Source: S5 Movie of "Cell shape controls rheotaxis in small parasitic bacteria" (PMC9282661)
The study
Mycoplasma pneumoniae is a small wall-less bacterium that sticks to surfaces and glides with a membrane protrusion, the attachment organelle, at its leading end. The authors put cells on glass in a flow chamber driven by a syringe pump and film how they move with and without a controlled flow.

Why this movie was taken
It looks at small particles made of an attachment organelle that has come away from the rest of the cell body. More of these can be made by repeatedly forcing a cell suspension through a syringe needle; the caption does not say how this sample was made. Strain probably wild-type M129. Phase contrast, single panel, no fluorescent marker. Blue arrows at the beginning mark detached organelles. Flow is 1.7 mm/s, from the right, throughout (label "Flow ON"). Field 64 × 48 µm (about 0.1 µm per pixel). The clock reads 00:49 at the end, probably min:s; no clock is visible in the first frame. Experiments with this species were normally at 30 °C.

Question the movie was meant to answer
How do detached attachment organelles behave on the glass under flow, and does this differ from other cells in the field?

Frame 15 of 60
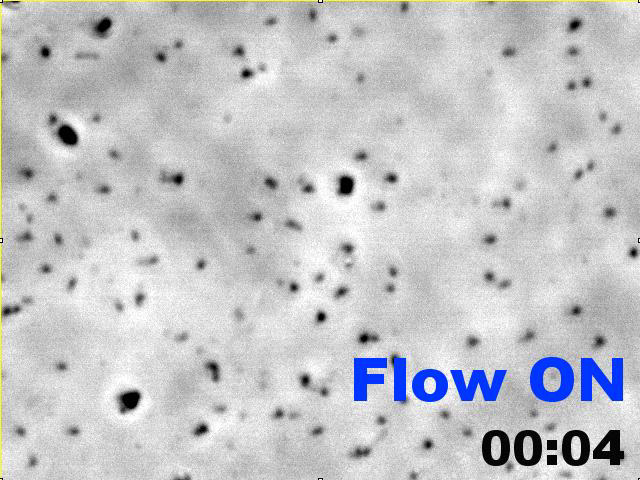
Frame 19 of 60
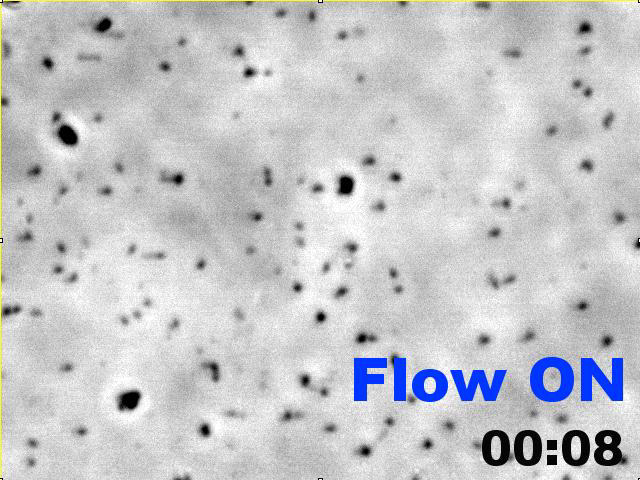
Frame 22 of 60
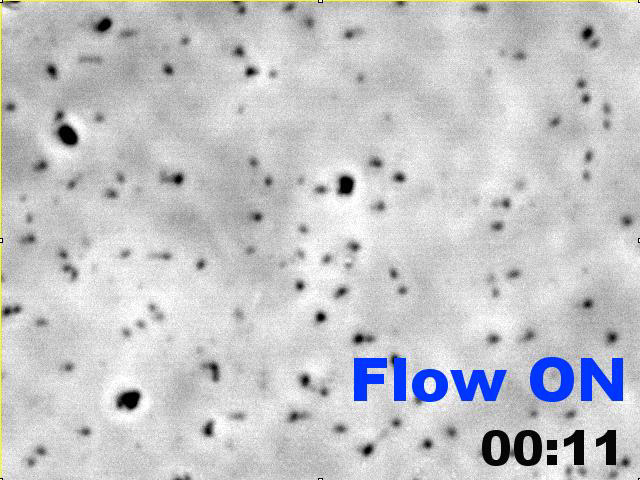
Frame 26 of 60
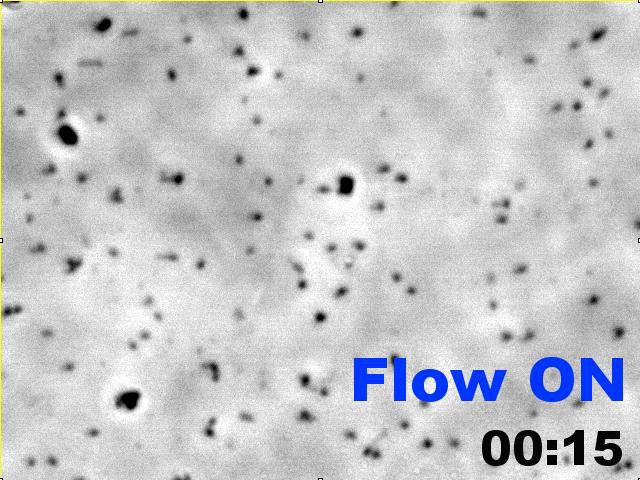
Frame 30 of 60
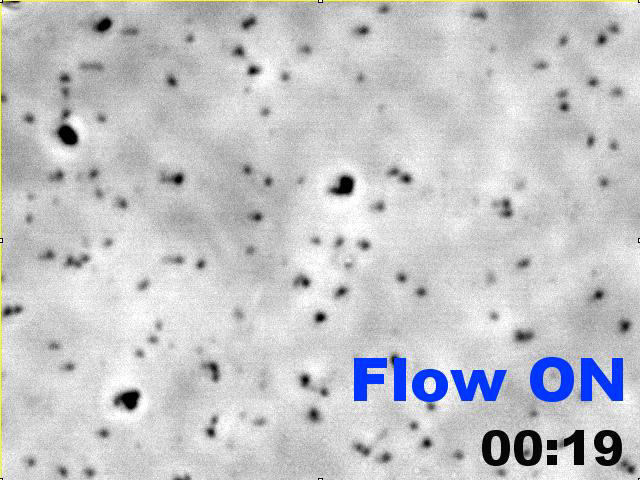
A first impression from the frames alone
Detached organelles differ about twofold in speed but trace rings of nearly the same radius, which fits a path set by organelle shape. Seen: one organelle rounds a ring of about 0.8 µm radius in about 17 s (0.3 µm/s). Another closes a ring of about 1 µm radius in about 39 s (0.15 µm/s). By rough reading of the close-ups, the one nearest the upstream edge traces a ring of about 0.7-0.8 µm radius over roughly 40 s, in the opposite sense to the tight-circling one. Inference: turning per micrometre is similar (about 1-1.3 rad/µm) although turning per second differs twofold. A fixed bend in the organelle core or an uneven spread of adhesin complexes would act this way, since a slower motor would follow the same arc more slowly. Both senses of rotation argue against steering by flow or by a surface pattern. Three particles are too few to establish this.

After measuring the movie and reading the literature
Broken-off gliding tips share no common radius
Three broken-off gliding tips of a Mycoplasma circle in similar small rings at different speeds, but the other three measurable marked tips run straighter or change their turning, and many whole cells turn as sharply when no liquid flows, so a shared radius is not a general rule.

What could not be tested comes first. No movie shows identified organelles without flow, organelle shape is not resolved, and closed rings were not counted in intact cells. Any cause of the turning is therefore inference.

Mycoplasma pneumoniae glides with an attachment organelle at its front, and detached organelles keep gliding. The first reader saw three tracing similar rings at different speeds and proposed a path set by organelle shape.

The rings are real. On a stable field (stuck particle 0.02-0.04 µm), radii are 0.80, 1.00 and 0.81 µm at 0.31, 0.146 and 0.126 µm/s, two clockwise and one counter-clockwise. Among these three, turning per micrometre has CV 0.16 and turning per second 0.56.

The generalisation does not hold. Ten particles are marked; eight were seeded and six gave usable curvature. Three of the six make no ring: one faster (0.246 µm/s) and one slower (0.086 µm/s) are nearly straight, and one with a ring-maker's speed has a 3.2 µm fitted radius and ends turning the other way. Over all six the CV of turning per micrometre is 0.78. One ring-maker drifts from about 0.5 to 1.2 rad/µm. This meets the reader's own refutation criterion.

Sharp turning is not peculiar to organelles. Before flow, 44% of 222 intact-cell tracks in S1, 21% of 38 in S2 and 46% of 134 in S3 turn at 0.6-1.5 rad/µm; in S1 under flow 5% of 239 do. Fig 2A draws intact cells looping without flow, Fig 4D draws isolated organelles on paths from straight to hooked, and the text reports their curved trajectories under flow.

Some results go against my reading. Three curvatures this alike arise in only 7.5% of random triples from ten tracks. One particle's turning rate follows its speed (r 0.84), as a shape-set path predicts, though another's does the reverse (r -0.76), with five windows each. Turning per micrometre is slightly less scattered than per second in all three organelle sets. The intact-cell tracks are automatic and unchecked by eye, and S1's scale is uncertain.

I judge ordinary varied gliding, with ring-makers picked from its strongly turning end, about 75% likely. What remains open is that an organelle may hold its own bias: one of six repeats its ring (0.80, then 0.82 µm), but behind an occlusion. The nearest paper I opened is the source itself. A 2008 M. genitalium title links organelle curvature to gliding, but I saw only its citation. The core's bend is described.

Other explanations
1. One common curvature set by organelle shape. Against: 3 of 6 marked movers do not share it; 'top' changes sense; M drifts about 2.5-fold between windows. For: the three rings have CV 0.16, R1 repeats 0.80 then 0.82 µm, and R2's turning rate follows its speed (r 0.84, five windows). About 5%.
2. Each organelle has its own semi-stable bias from shape or contact geometry. For: R1 only, 1 of 6, two laps. Against: 'top', and drift in M. Not excluded, about 25%; compatible with the best explanation.
3. Constant turning per second. Against: R1 turns about 0.3 rad/s, M and R2 0.12-0.14; R2's turning rises with speed. For: |curvature| falls as speed rises in M (r -0.88) and R2 (r -0.72), five windows each, but M's turning rate also falls (r -0.76), which neither rule predicts. In intact cells before flow the CV of |curvature| and of turning rate are nearly equal (0.72/0.77, 1.10/1.09, 0.70/0.72), so they do not separate rules 1-3. About 8%.
4. Steering by flow. Against: both senses and full circuits under constant flow. A small modulation is not excluded. About 3%.
5. Drift, tether or identity swap. Against: stable field, stuck particle stays put. The R1 gap could hide a swap, about 10% for lap 2 alone; lap 1, M and R2 do not depend on it.

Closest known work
Nearest opened: PMC9282661 itself. Same organelles and curved paths under flow; it has no curvature statistics. Left as new here: measured radii and senses, three non-ringing counterexamples, and one particle with two similar laps.
PMC4833410 (opened, passages): detached DNA-free terminal organelles of M. genitalium, 54.1% motile; no path radius in those passages.
PMC4923136 (opened, passages): review; core bends about 30 degrees, giving a left-right axis, with orientation during gliding unknown.
PMC4959525 (opened, passages): bent core plates by tomography, no paths.
PMC8498583 (opened, passages): intact M129 and FH trajectories; no curvature analysis in those passages.
PMC2759538 (opened, reference list match) and PMC11984735 (opened, no match).
Not opened: Burgos et al. 2008, whose title, seen only as a citation, says deleting MG_217 in M. genitalium modifies gliding by altering terminal organelle curvature. It is a lead that the shape idea is already in print; it was not checked.

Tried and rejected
First tracking attempt failed on thresholds. In a check the C track jumped to a brighter cell after t10 (cut), and R1 was lost behind a dark cell (second lap re-seeded).
Common curvature in ten tracks, four of them faint and unmarked with uncertain identity: CV per µm 0.59, per second 0.77, r of |curvature| with speed 0.07. Per-µm turning is thus slightly less scattered than per-second turning in every set, which leans toward geometry rather than a clock but not toward one radius.
Preferred handedness: 3 of 10 counter-clockwise; intact cells 66 against 92 in S1, 60 against 42 in S3; no consistent bias.
Faint tracks in other movies (8-12 per condition at most) do not agree on speed-curvature sign (r -0.69 to +0.48) and are not identified organelles.
Within-particle speed tests rest on five windows each and contradict one another.

